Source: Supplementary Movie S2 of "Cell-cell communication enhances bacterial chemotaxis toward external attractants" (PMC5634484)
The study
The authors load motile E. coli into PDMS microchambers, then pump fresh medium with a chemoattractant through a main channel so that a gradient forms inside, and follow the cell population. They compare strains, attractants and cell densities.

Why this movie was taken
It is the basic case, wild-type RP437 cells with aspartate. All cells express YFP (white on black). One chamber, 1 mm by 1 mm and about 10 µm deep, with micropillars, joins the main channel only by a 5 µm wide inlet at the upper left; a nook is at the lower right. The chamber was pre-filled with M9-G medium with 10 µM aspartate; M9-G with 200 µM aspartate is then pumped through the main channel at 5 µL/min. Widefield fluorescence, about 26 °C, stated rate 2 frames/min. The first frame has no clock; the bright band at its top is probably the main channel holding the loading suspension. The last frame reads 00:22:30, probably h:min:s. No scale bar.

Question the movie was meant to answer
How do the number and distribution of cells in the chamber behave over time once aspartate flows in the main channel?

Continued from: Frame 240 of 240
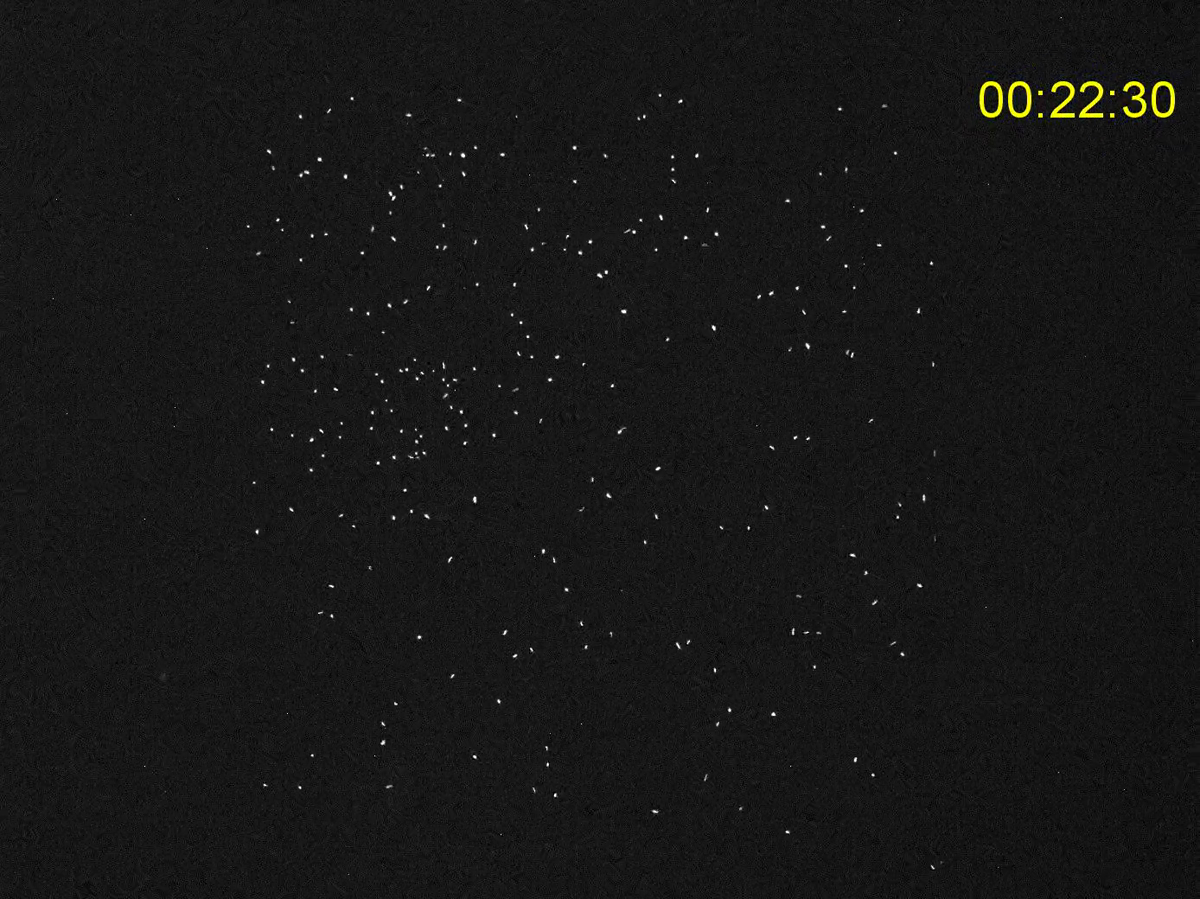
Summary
Each cell swims by run and tumble. From other work, aspartate rising at Tar lowers CheA activity and CheY-P, so runs up the gradient lengthen, while methylation resets sensitivity. Before the clock started, about 2,100 cells were scattered through the chamber, rising to about 2,300 by time zero as loading continued. After flow cleared the channel suspension, cells crowded along the inlet walls by about 0:54, and regions farther away then thinned as the median cell approached the inlet at about 1-1.5 µm/s. By 3:30 even the far corner had lost most of its cells, so the population was climbing against its own density. Exit overlapped with this climb: numbers fell from about 1:00, to 1,830 by 3:30 and 1,200 by 5:42, when cells packed the inlet corner and formed intermittent columns in the passage. Loss peaked near 300 cells per minute around 5:00, then slowed, leaving 780 at 7:30, 450 at 10:30, 290 at 16:30 and about 260 at 22:30. Probably the narrow inlet first sustained a gradient, then aspartate evened out inside and the bias weakened.

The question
The cells went from a chamber-wide scatter (frame 1) to a broad crowd toward the inlet (frame 50), then a tighter corner crowd (frames 61-72). The inlet quadrant's share rose from about 28% to 62% of the cells, while the total fell from about frame 28 onward, fastest at frames 50-90 and little after frame 180. About nine in ten cells left. The movie answers the question clearly for distribution and number; total YFP signal falls with the counts, so overlap does not create the loss, though counts in the packed corner are minimum values. Exit is supported by passage columns, missing cells and faint streaks that trail from the passage mouth to one side, though no cell was tracked all the way. Without a no-gradient control, aspartate as the cause is likely but unproven here.

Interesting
First, Tar sensing alone may not explain the speed. In the paper's movie of *tsr* mutants, which lack a different receptor and should still sense aspartate, no inlet crowd forms and about 1,000 of 3,000 cells remain after 90 min, against about a tenth after 22 min here. Tsr mediates attraction to self-produced AI-2 (PMC5056481), so a signal from the cells could amplify the climb. I am fairly confident of the difference, less of its cause, since the mutant's chamber had more cells. Wild-type cells at low density, and mutants lacking the signal's sensor, would test it.

Second, a patch 350-450 µm from the inlet, visible from about 8:20 to the end, consists mostly of non-swimming cells: they wander with a diffusion coefficient near 0.3 µm²/s, as expected from thermal motion. About 70 such cells remain in the chamber, and I am confident they are not swimming. Why they lie in an arc around the inlet is unknown; loading flow is one guess, and following a dye and killed cells during loading would test it.

Third, nearly 200 swimmers also stayed behind, still somewhat denser near the inlet. They could be weak responders, or normal cells stranded when the gradient flattened. Neither is favoured. A renewed, higher aspartate step would distinguish them: normal cells should climb again.

